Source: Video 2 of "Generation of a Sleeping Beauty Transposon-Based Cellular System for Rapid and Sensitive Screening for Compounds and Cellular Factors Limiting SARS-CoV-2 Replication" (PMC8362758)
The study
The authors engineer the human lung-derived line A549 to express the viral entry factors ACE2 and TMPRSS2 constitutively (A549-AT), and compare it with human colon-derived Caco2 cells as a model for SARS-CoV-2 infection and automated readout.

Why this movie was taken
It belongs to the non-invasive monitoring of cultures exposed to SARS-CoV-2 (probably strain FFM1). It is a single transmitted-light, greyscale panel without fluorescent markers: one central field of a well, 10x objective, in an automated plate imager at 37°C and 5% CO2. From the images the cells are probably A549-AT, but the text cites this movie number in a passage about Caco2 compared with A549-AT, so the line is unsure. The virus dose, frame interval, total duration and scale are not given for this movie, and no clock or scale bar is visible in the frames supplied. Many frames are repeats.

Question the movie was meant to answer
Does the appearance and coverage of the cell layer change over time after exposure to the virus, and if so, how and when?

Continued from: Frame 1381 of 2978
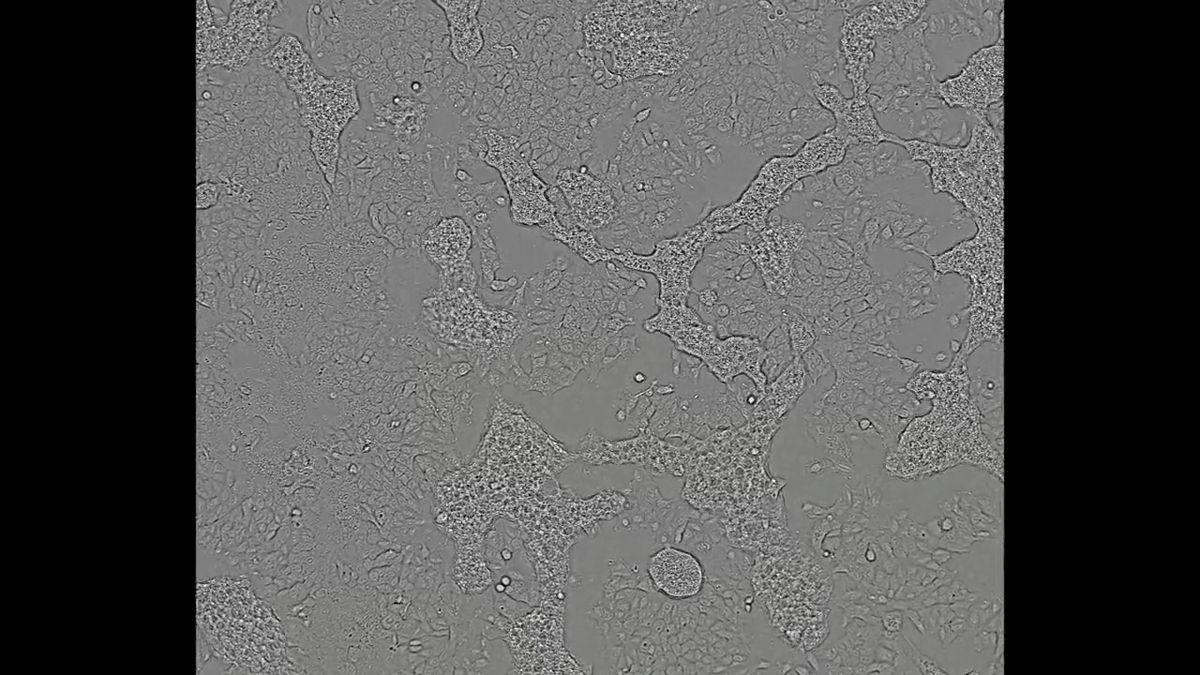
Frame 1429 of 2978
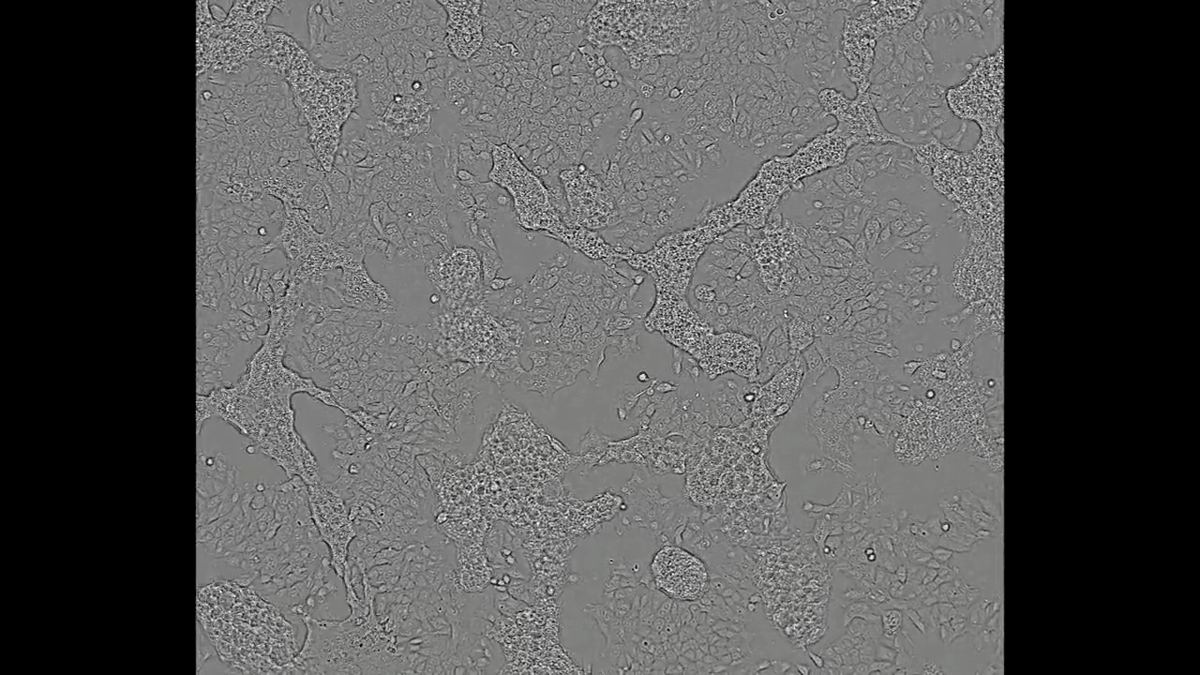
The last large flat syncytium, on the left side of the layer, is now contracting. Small openings appear first toward the lower left, and one soon becomes a smooth, concave gap edged by a taut arm. From there contraction spreads both ways along the left side: downward, drawing out a long arm toward the lower edge, and upward, reaching the grainy upper-left area only at the end and leaving one branched band. This ordered spread through continuous cytoplasm supports pull being passed along it. Yet the upper-left and lower-left cytoplasm turns grainier before its edges move, so staggered infection stages probably contribute. Cells with individual outlines remain in the islands alongside.

Some older masses are meanwhile entering the phase that the first small sphere reached earlier. The lower-right one loses its sharp margin and becomes a dim, diffuse field of grains, and the adjoining right-edge band and the two-lobed mass left of centre also fade. Neighbouring cells stay crisp, so defocus alone is unlikely. These syncytia are probably losing cortical tension and membrane integrity as they die, although relaxation and flattening could look similar without a viability marker. Stalling is therefore not their final state, as my earlier notes implied.

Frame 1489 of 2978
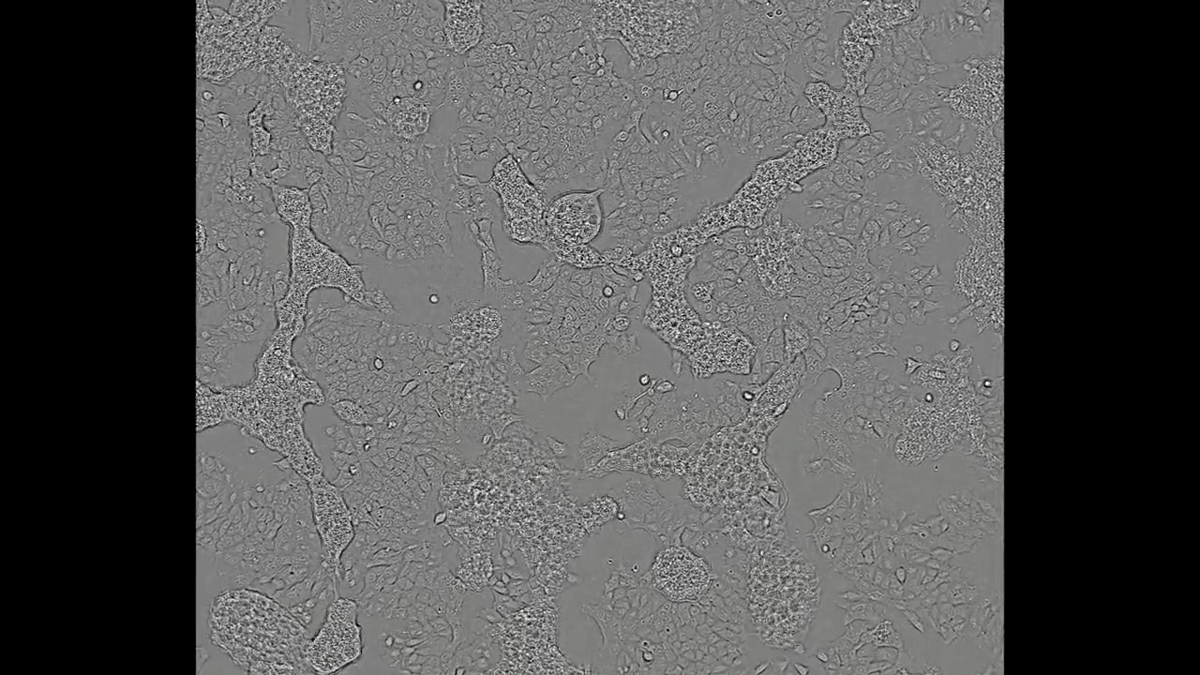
Early contraction and late-stage failure are now running side by side in different syncytia. On the left, the last fused area quickly pulls its ragged upper part into a smooth, concave band, then shortens little; a long side arm retracts to a stub. Flat cytoplasm at the lower left gathers into a compact body. Beside the central band, the oval that had rounded up alone before the bands reached it changes again: after a long period with a frayed edge it becomes a compact, sharply rimmed sphere, keeping one pointed corner that probably marks a remaining anchor. Either its cortex has tightened again, perhaps pulled by the adjoining band, or its membrane is ballooning with fluid, so a frayed rim alone is not proof of death.

Older masses are softening instead. Early on, the bridge to the right-edge mass is lost and that mass loses its sharp, concave margin, as expected if cortical tension fails, though which came first is unclear. The larger lower-centre mass blurs too. The two-lobed mass left of centre fades gradually; then its upper lobe abruptly shifts toward the lower one, leaving apparently bare substrate, so anchorage has probably given way.

This supports a contract, stall and soften sequence, probably ending in death. Individually outlined cells persist between the masses without clearly closing the gaps.

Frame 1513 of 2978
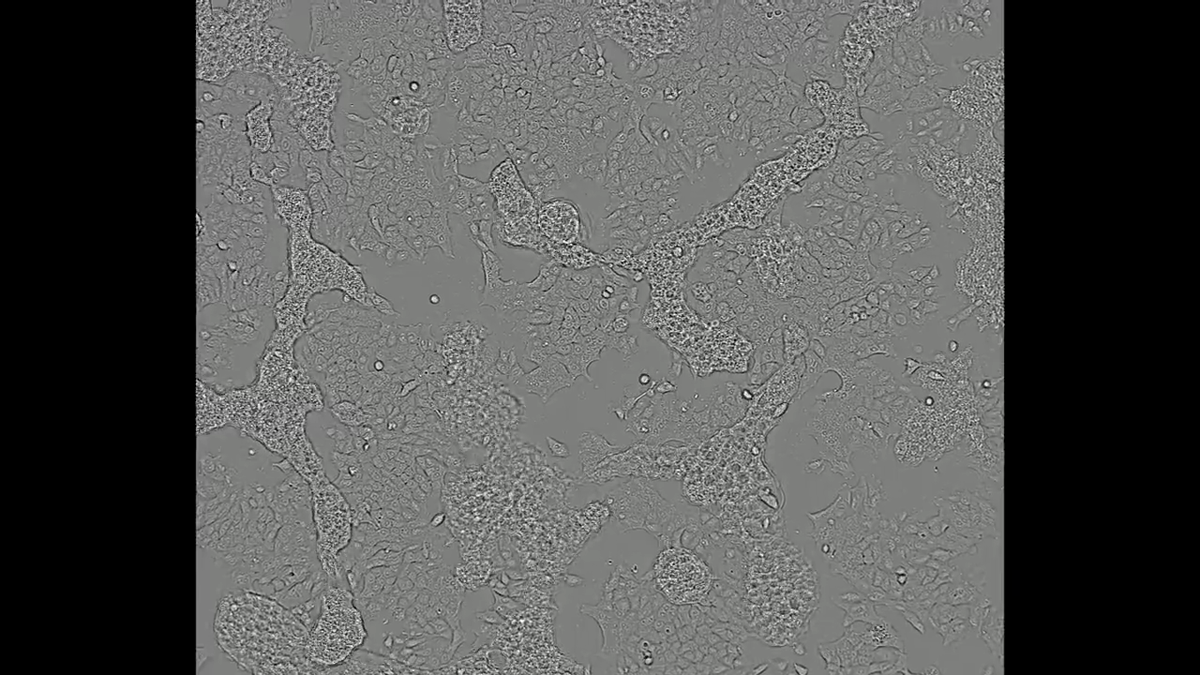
Syncytia are still losing their anchors while separate cells nearby keep dividing. The re-rounded oval beside the central band first loses its pointed corner and becomes a smooth sphere with an almost complete rim. The rim then fades, and within a few frames the granular contents occupy a smaller body. One reading is that the corner was a last attachment, whose release let cortical tension round the body and pull it in, perhaps with flow into the adjoining band. The alternative, which the fading rim favours, is that a membrane swollen away from the contents ruptured.

The two-lobed mass left of centre shifts again early on. Its upper lobe moves down and its lower lobe bulges toward the gap with a blurred, granular margin, then changes little, as expected of weakly held, softening material. At the lower left, the compact angular body becomes rounded only late.

In the island below the central band, a rounded cell becomes a tight pair of similar bodies that persists, probably a mitosis, though the daughters have not re-spread. Division therefore probably continues outside the syncytia, but the gaps do not visibly close.

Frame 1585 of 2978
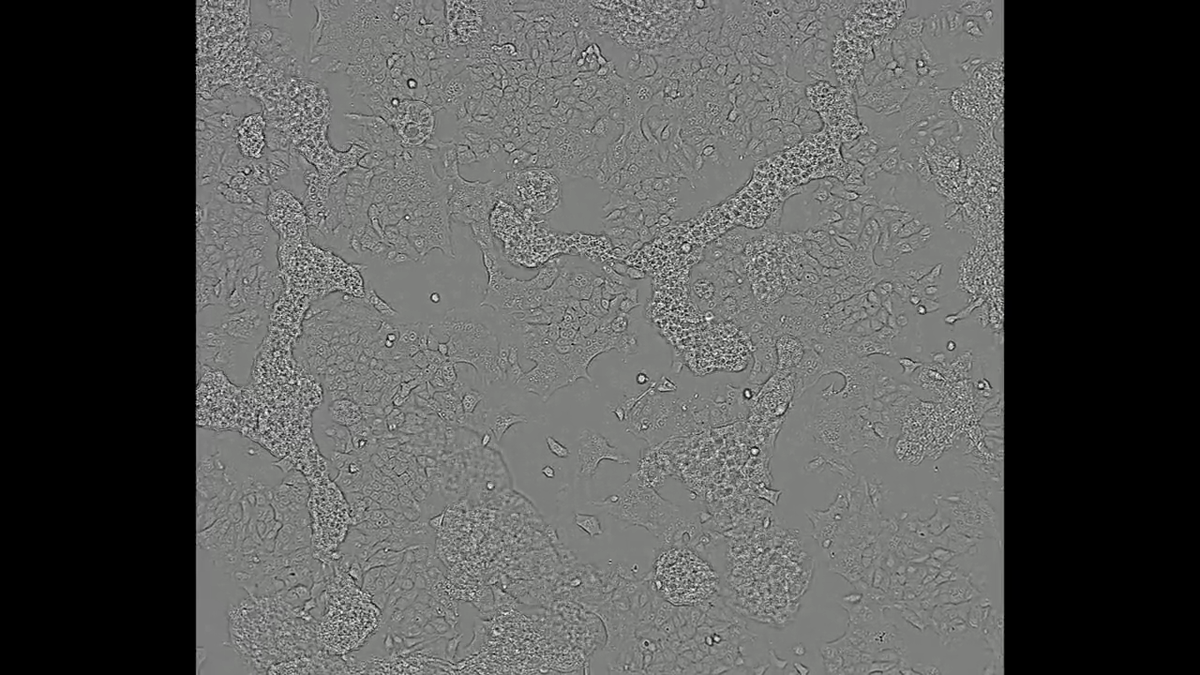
The older syncytia are now detaching, with the two-lobed mass left of centre going furthest. It slides down early, loses sharpness and sinks onto the larger mass below it, until the two can no longer be told apart. That larger mass meanwhile shortens its right arm to a stub, which blurs into the main body. Later a smooth, domed rim surrounds the merged, dim contents, consistent with a ballooning membrane or a lifted edge out of focus, so it is probably dying and peeling away. At the bottom edge another diffuse mass spreads sideways into a neighbouring gap, again suggesting weak anchorage.

As the two-lobed mass recedes, flat, individually outlined cells appear where it lay, and a few separate cells remain in the gap. It had therefore probably been partly draped over unfused cells, so its footprint overstated the area lost to fusion.

Elsewhere tension persists. An arm left of the central band loses its upper anchor and rounds up quickly, then settles into a smooth, curved band, and the mass to the right of lower centre slowly retracts its left arm. The rounded mass at the lower left fades instead, so contraction and failure remain unsynchronised.

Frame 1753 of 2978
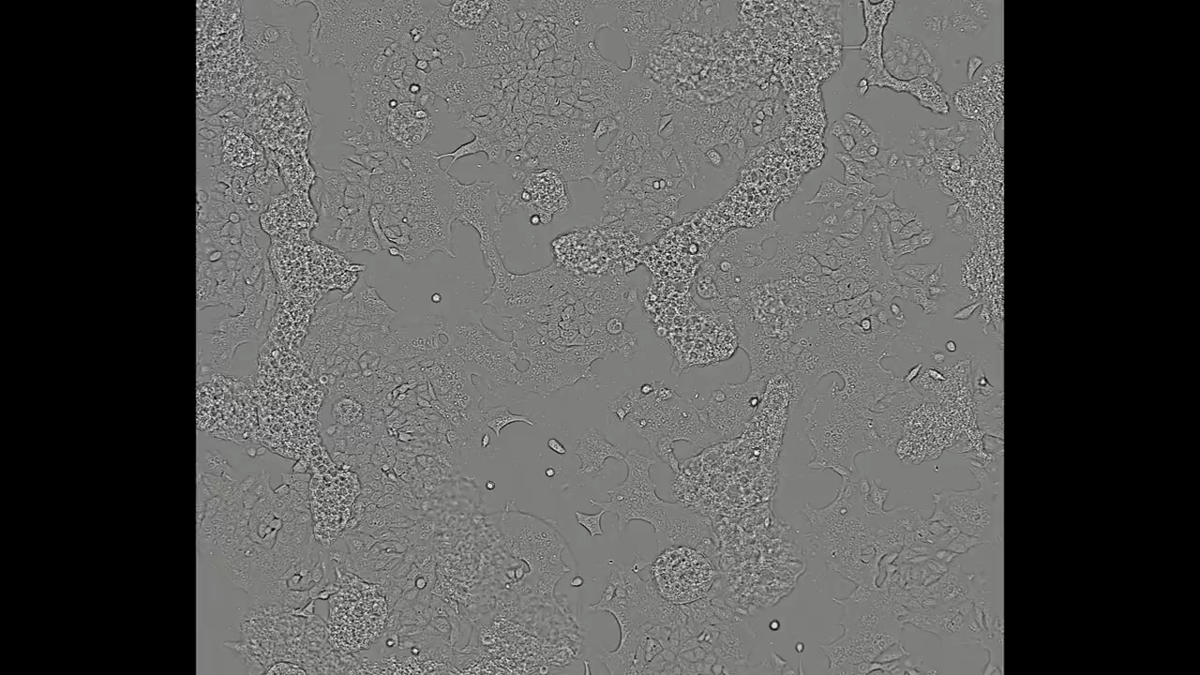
The infection is probably moving into the surviving islands, where unfused cells seem to be forming a second set of syncytia. In the island left of the central band and in those to the right of the lower-centre mass, individual outlines fade into flat, grainy areas whose free edges become smooth and concave. This qualifies my earlier contrast between separate cells and fused masses, though thinning cells could look similar. Division has not stopped: above the central band, one cell rounds up and then becomes a pair.

Older syncytia are still shortening. The central band's left arm progressively thickens into a compact lobe, and the lower-centre mass loses ragged extensions to leave a tapered shape. Near the upper-right corner, a forked body appears late beside new gaps, apparently tied to the main band by a taut strand, so tension persists there.

The dim, merged mass at the lower left of the central gap fades further over flat cells. The softened top-centre mass, one of those that contracted in the first wave, spreads and slides along the top edge until it meets the band. Both are consistent with poorly anchored material.

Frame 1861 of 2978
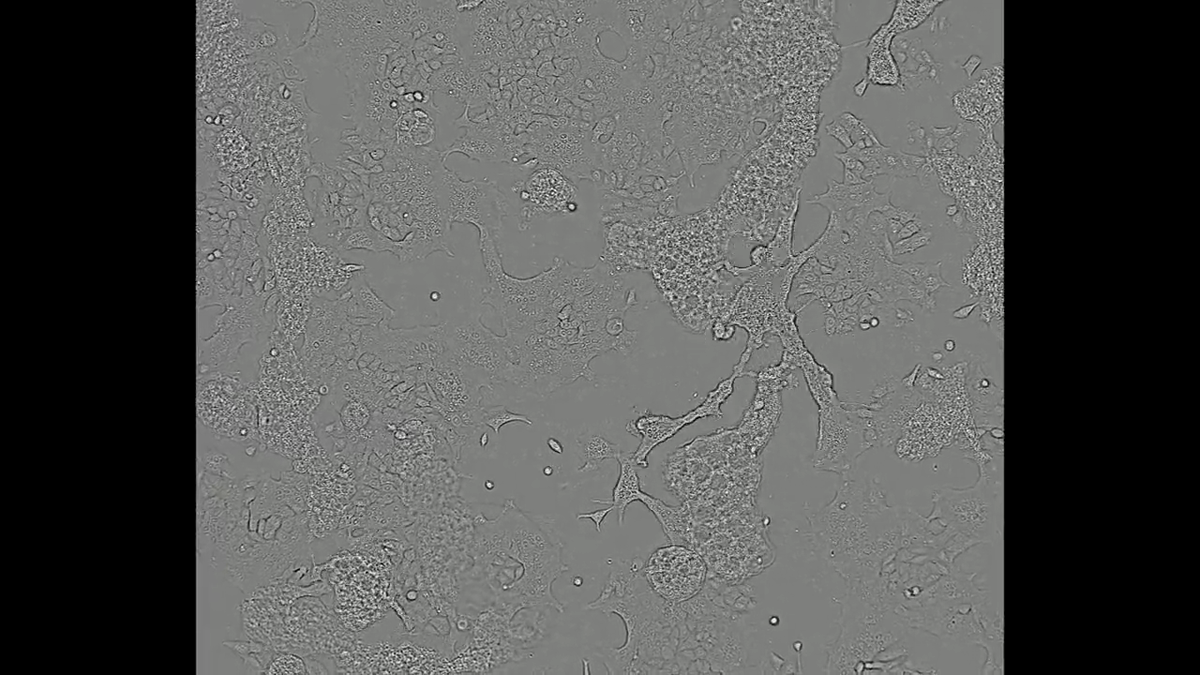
The second set of syncytia is now contracting, which supports the view that the surviving islands had fused. Between the central band and the lower-centre mass, flat grainy cytoplasm changes little at first; then a strip left of the lower-centre mass condenses into an arm. By the end, a branched hub pulls on taut arms across newly opened gaps. This late, fast recruitment repeats the first wave, with actomyosin tension probably exceeding adhesion and passing through connected cytoplasm. Whether the hub has fused with the older masses or only overlies them is unclear.

The central band meanwhile draws its left and lower lobes into one wedge, and the forked body near the upper-right corner retracts its side arm early.

On the left, the long band loses contrast along nearly its whole length within about 30 frames, while keeping much of its footprint. The upper part fades first, then the middle in one abrupt step, then the lowest lobe. Nearby cells stay crisp, and the ordered steps fit membrane failure passing through one shared cytoplasm, although relaxation could contribute. The domed rim at the lower left also disappears, leaving flat, individually outlined cells visible.

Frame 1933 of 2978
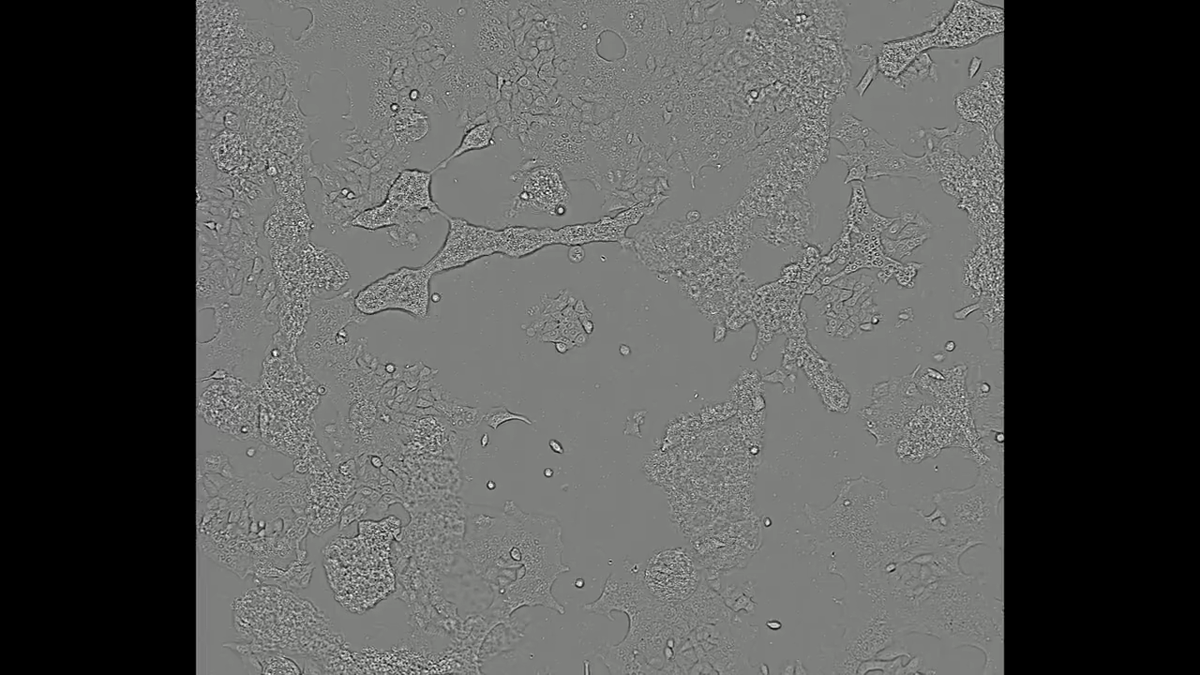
The last large fused area left of the central band is now contracting. It stays flat at first, then its lower edge tightens and the sheet quickly pulls away from the central gap. Its tension later redistributes into a long band, with separate lobes on the left. A small cluster of individually outlined cells stays behind, so that syncytium had surrounded or overlain cells that remained unfused or better anchored.

Failure meanwhile passes through the older masses in order. The central band fades from the top downward while keeping its footprint, then the branched hub softens. Before the hub fades, its bridge to the lower-centre mass snaps; the severed arm stays sharp beside that mass, and both fade only at the end. This suggests the hub had fused with the dying band, and that membrane failure spreads through continuous cytoplasm and is delayed across a break. Different infection stages could also explain the order, and death remains unproven without a viability marker.

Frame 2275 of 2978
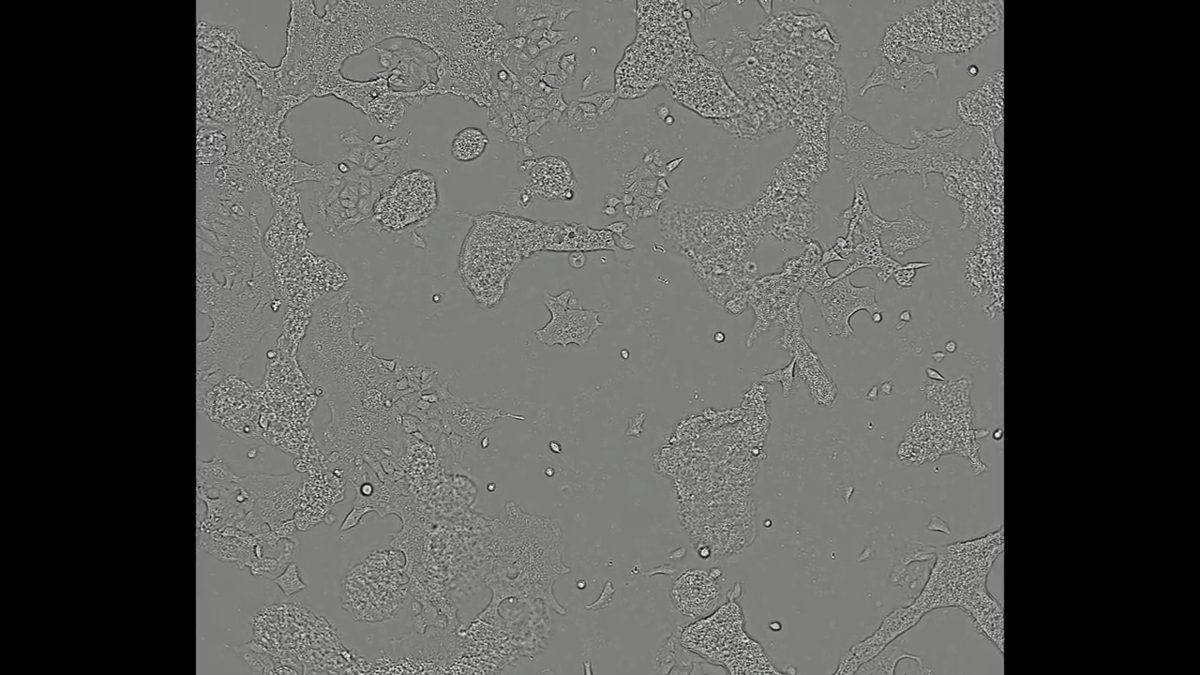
A further round of contraction is pulling in areas that were still flat. The lower-right sheet goes first, drawing into a forked band, and the top-centre and bottom-centre areas quickly follow. Grainy upper-left cytoplasm holds until the end, then opens a concave gap. These sites are separated, so local infection stage probably sets the timing more than pull from one mass.

On the left, the strands between the contracted bodies thin and are lost, and the freed bodies become rounder, as cortical tension predicts. The long band first absorbs its notch into a smooth arm, then loses its lower-left anchor and shortens rapidly.

The small cluster left in the central gap loses its individual outlines and becomes one flat, scalloped body. Its cells have probably fused late, so they were not durably spared, as I had implied. The upper-right and lower-left masses meanwhile fade without shrinking much, fitting late membrane failure. Other separate cells persist, but do not visibly refill the gaps.

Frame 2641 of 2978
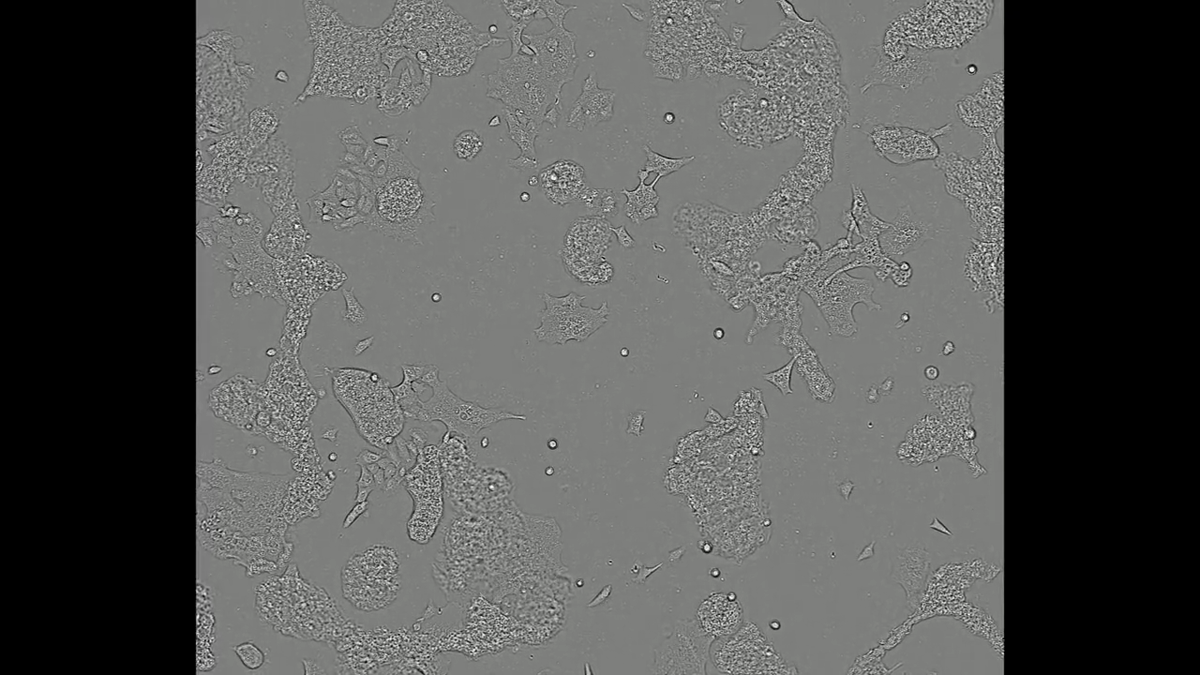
The surviving islands are still feeding the same cycle of fusion, contraction and failure. Left of centre, the last broad flat area draws into a taut strip early, splits into two tapered bodies, then shortens slowly into blunt lobes. Separate cells remain where it withdrew, so they had escaped fusion or lay beneath it. Near the right edge, a forked flat area likewise condenses into a spindle that later becomes oval.

The long band in the central gap shows failure following quickly. Its left part gives way suddenly early on, and within a few tens of frames the whole band collapses onto its right-hand end, which still holds, and balls up there. Its smooth rim then disappears, leaving a dim, curved mass. The top-left and lower-right masses also fade, probably as membranes fail.

New fusion is likely at top centre, where separate cells lose their outlines and form a grainy, concave-edged sheet; a smaller cluster below becomes a taut, star-shaped body. The scalloped syncytium stays flat throughout, so fusion does not set a fixed time to collapse; small size or strong anchorage may delay it.

